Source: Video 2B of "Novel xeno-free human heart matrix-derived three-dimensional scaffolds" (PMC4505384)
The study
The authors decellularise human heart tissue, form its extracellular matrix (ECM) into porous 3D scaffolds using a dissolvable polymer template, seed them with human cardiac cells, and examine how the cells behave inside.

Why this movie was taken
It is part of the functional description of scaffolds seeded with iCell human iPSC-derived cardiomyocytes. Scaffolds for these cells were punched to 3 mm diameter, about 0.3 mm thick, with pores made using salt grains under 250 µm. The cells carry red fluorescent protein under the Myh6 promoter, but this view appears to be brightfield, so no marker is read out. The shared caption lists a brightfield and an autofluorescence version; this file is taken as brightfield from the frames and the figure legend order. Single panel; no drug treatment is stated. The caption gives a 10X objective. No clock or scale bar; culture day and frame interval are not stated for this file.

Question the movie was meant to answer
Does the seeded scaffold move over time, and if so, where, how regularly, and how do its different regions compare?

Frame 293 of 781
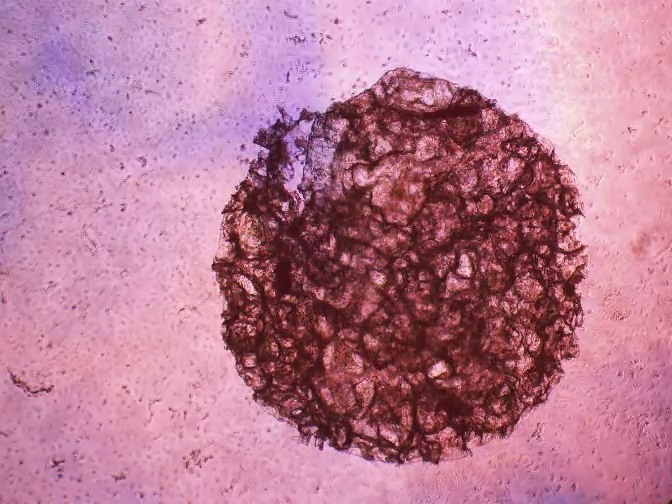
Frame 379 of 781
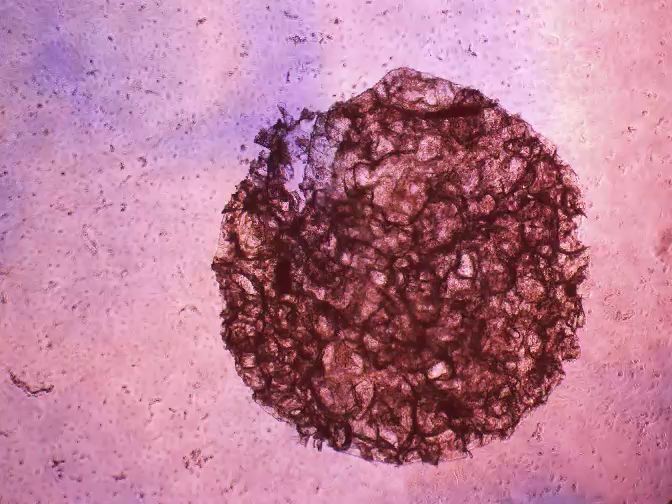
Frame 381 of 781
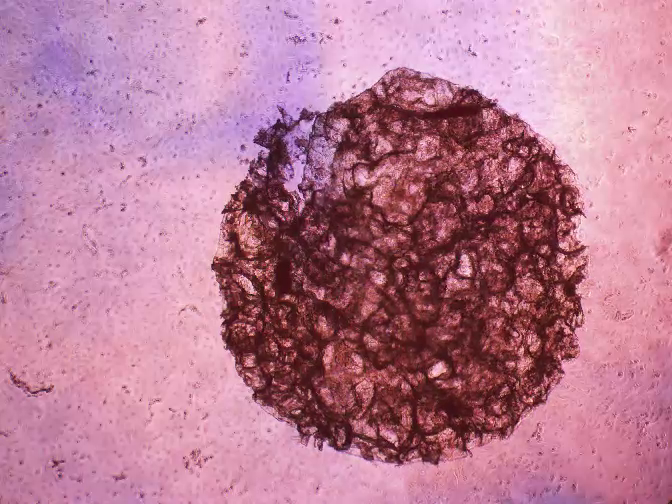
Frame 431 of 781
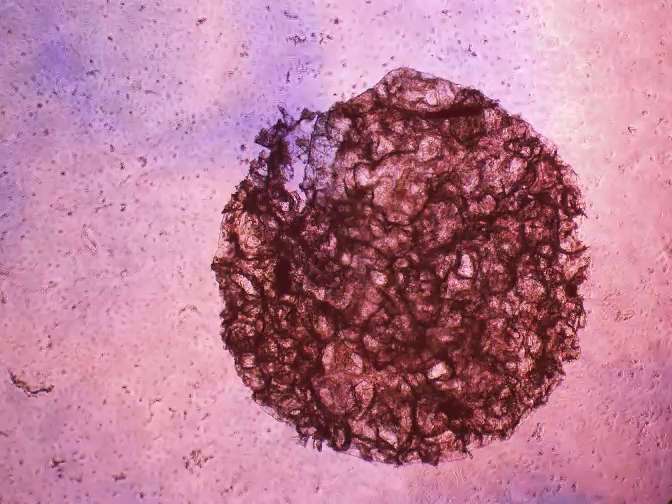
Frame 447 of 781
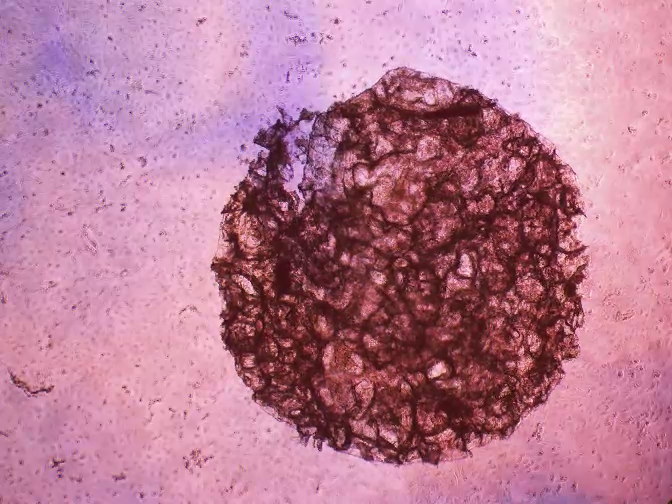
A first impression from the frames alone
Early beats follow the preceding activation at nearly the same delay, 34 to 37 frames. From the listed peaks, the whole-disc beat at 328 follows 291 by 37 frames, the solitary patch beat at 365 follows 328 by 37, and the solitary beat at 475 follows 441 by 34. The other whole-disc intervals are 43 to 59 frames. In established electrophysiology, a nearly fixed delay suggests an event triggered by the previous beat (a delayed afterdepolarisation or local re-entry), whereas an independent protected pacemaker would give varying delays. The 291, 328, 365 series also reads as two consecutive cycles of one fast focus, the first conducted and the second blocked. That link is inference: the patch does not visibly lead at 328, and three delays are few.

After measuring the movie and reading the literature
Stray patch beats, but their trigger is undecided
In one beating heart-cell scaffold, a small patch contracted almost alone in 2 of 14 cycles and 1 whole-scaffold beat came early, but three delays of 36 to 39 frames cannot show whether the previous beat triggered them or a separate pacemaker did.

What cannot be settled comes first: nothing in this movie tests cause. There is no voltage signal, drug or long record, and only one scaffold.

A porous human-heart-matrix disc seeded with iPSC cardiomyocytes contracts as one unit, but not perfectly. In 2 of 14 cycles, near frames 365 and 475, strain mapping finds a small patch on the left shortening while the rest of the disc is mainly tugged along. The background stays still, and the two maps correlate at 0.68 where quiet periods reach at most 0.26. The motion is too slight to pick out in still frames. One whole-disc beat, at 328, also comes early.

The first reader inferred from delays of 34-37 frames that each early beat was set off by the preceding one. At half-upstroke the delays are 36.1, 39.4 and 35.9: similar, but less exact. Four measurements weaken the inference. Random delays would agree this well about 5% of the time, and the two patch delays alone about 25%, before allowing for the early whole-disc beat being picked for its shortness. The patch beats lock at least as well to the beat that follows (20.1 and 20.2 frames). The same times fit a separate pacemaker of period near 36.6 frames, although five visible slots are empty, so a continuous one fails too. And the patch does not lead the early beat in strain, though lower-left displacement is slightly early there.

The contraction order also changes. The patch shortens before the disc median in 5 of 5 beats up to 233 and after it in 10 of 10 from 292, at four thresholds, across a 59-frame interval; all three stray events follow. Against reading this as a pacemaker shift: the step is about one frame, below the sampling; 9-15% of windows elsewhere separate as cleanly; displacement onset changes in the opposite sense in the lower left; and the cut was chosen afterwards. A weakly coupled patch in a scaffold with a wandering leading site is the plausible account, but inferred.

What appears to be the same scaffold, in autofluorescence, shows no such event in 18 cycles, although injected copies are recovered in all 18.

The paper describes unison beating and attributes irregular electrode recordings to subpopulations in incompletely confluent tissue. Changes of leading site with long intervals are described in murine monolayers, and parasystole is modelled using human iPSC cardiomyocyte spheroids. What remains is two measured stray contractions in one scaffold: an ordinary irregularity, with its mechanism open.

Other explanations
(a) Beats triggered by the preceding activation (afterdepolarisation or local re-entry), about 20%. For: 3 delays of 36.1, 39.4, 35.9. Against: three uniformly scattered delays fall within 3.6 frames 4-6% of the time and the two patch delays alone 23-27%, before allowing for the whole-disc beat having been picked as the shortest interval; the patch does not lead at 328 by strain; 10 of 12 cycles long enough to show a solitary beat at this delay had none; the delay to the NEXT beat is tighter. In the lower-left periphery displacement at 328 is slightly early, which is weak evidence for a left-sided origin.
(b) Independent or intermittently blocked pacemaker of period about 36.6 frames, about 15%. For: 109.7 = 3 x 36.6, and 36.1 and 39.4 are each about one period, the kind of common divisor the reader named as refuting; slots between the patch beats fall within contraction (396.8) or on a whole-disc beat (433.3). Against: five visible slots empty (67.6, 213.9, 250.5, 579.6, 689.3), so it needs exit block or a short life. Main cycles of about 54.9 are about 1.5 x 36.6, so fixed coupling and a fixed lattice predict nearly the same times and this movie cannot separate them.
(c) Patch beat resets the main pacemaker, about 5%: the two cycles holding patch beats are the longest of the eight after 328 (59.5, 56.1 against 52.4-55.6; chance 1 in 28), but 59.5 also follows an early beat and an equal 59.1 interval held no patch beat.
(d) Drift, splice, debris or other, about 5%: background still and strain maps repeat.

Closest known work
Nearest: PMC9541716 (opened, passages): murine cardiac monolayers whose site of origin switches often, longer inter-beat intervals going with larger changes of origin. Same: one long interval with a change in contraction order. Differs: electrodes, murine cells, 2D, many switches, no solitary patch. Left as new: only that two solitary patch contractions can be measured in one human iPSC-cardiomyocyte heart-matrix scaffold described as beating in unison.
PMC12900431 (opened, passages): phase resetting in human iPSC cardiomyocyte spheroids used to model modulated parasystole. Differs: optogenetic stimulation, many cycles, Holter data.
PMC5797566 (opened, passages): fixed coupling is generally read as re-entry or triggered activity, variable as automaticity or parasystole, from 20 intervals per patient; supports the reader's premise and shows how few three delays are.
PMC3433449 (abstract opening only): afterdepolarisations in CPVT iPSC cardiomyocytes.
PMC7381987 (abstract opening only): fibroblasts and electromechanical function in hiPSC engineered tissue.

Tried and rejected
Stage motion and debris as source of the patch events (background still). Chance resemblance of the two strain maps (0.68 against at most 0.26 in quiet pairs). Other patch events in diastole: outside the two, the smoothed patch signal peaks at 0.30, on the tail of beat 98. Repetition in Video 2A: none, with injection control. Uninterrupted parasystole over the whole movie: five visible slots empty. Origin of beat 328: single-beat maps too noisy. Contraction-order change as a property of the patch alone: rejected, 9-15% of windows separate equally cleanly. The 40X movies gave no readable beat train by frame difference, so they do not count as absence.

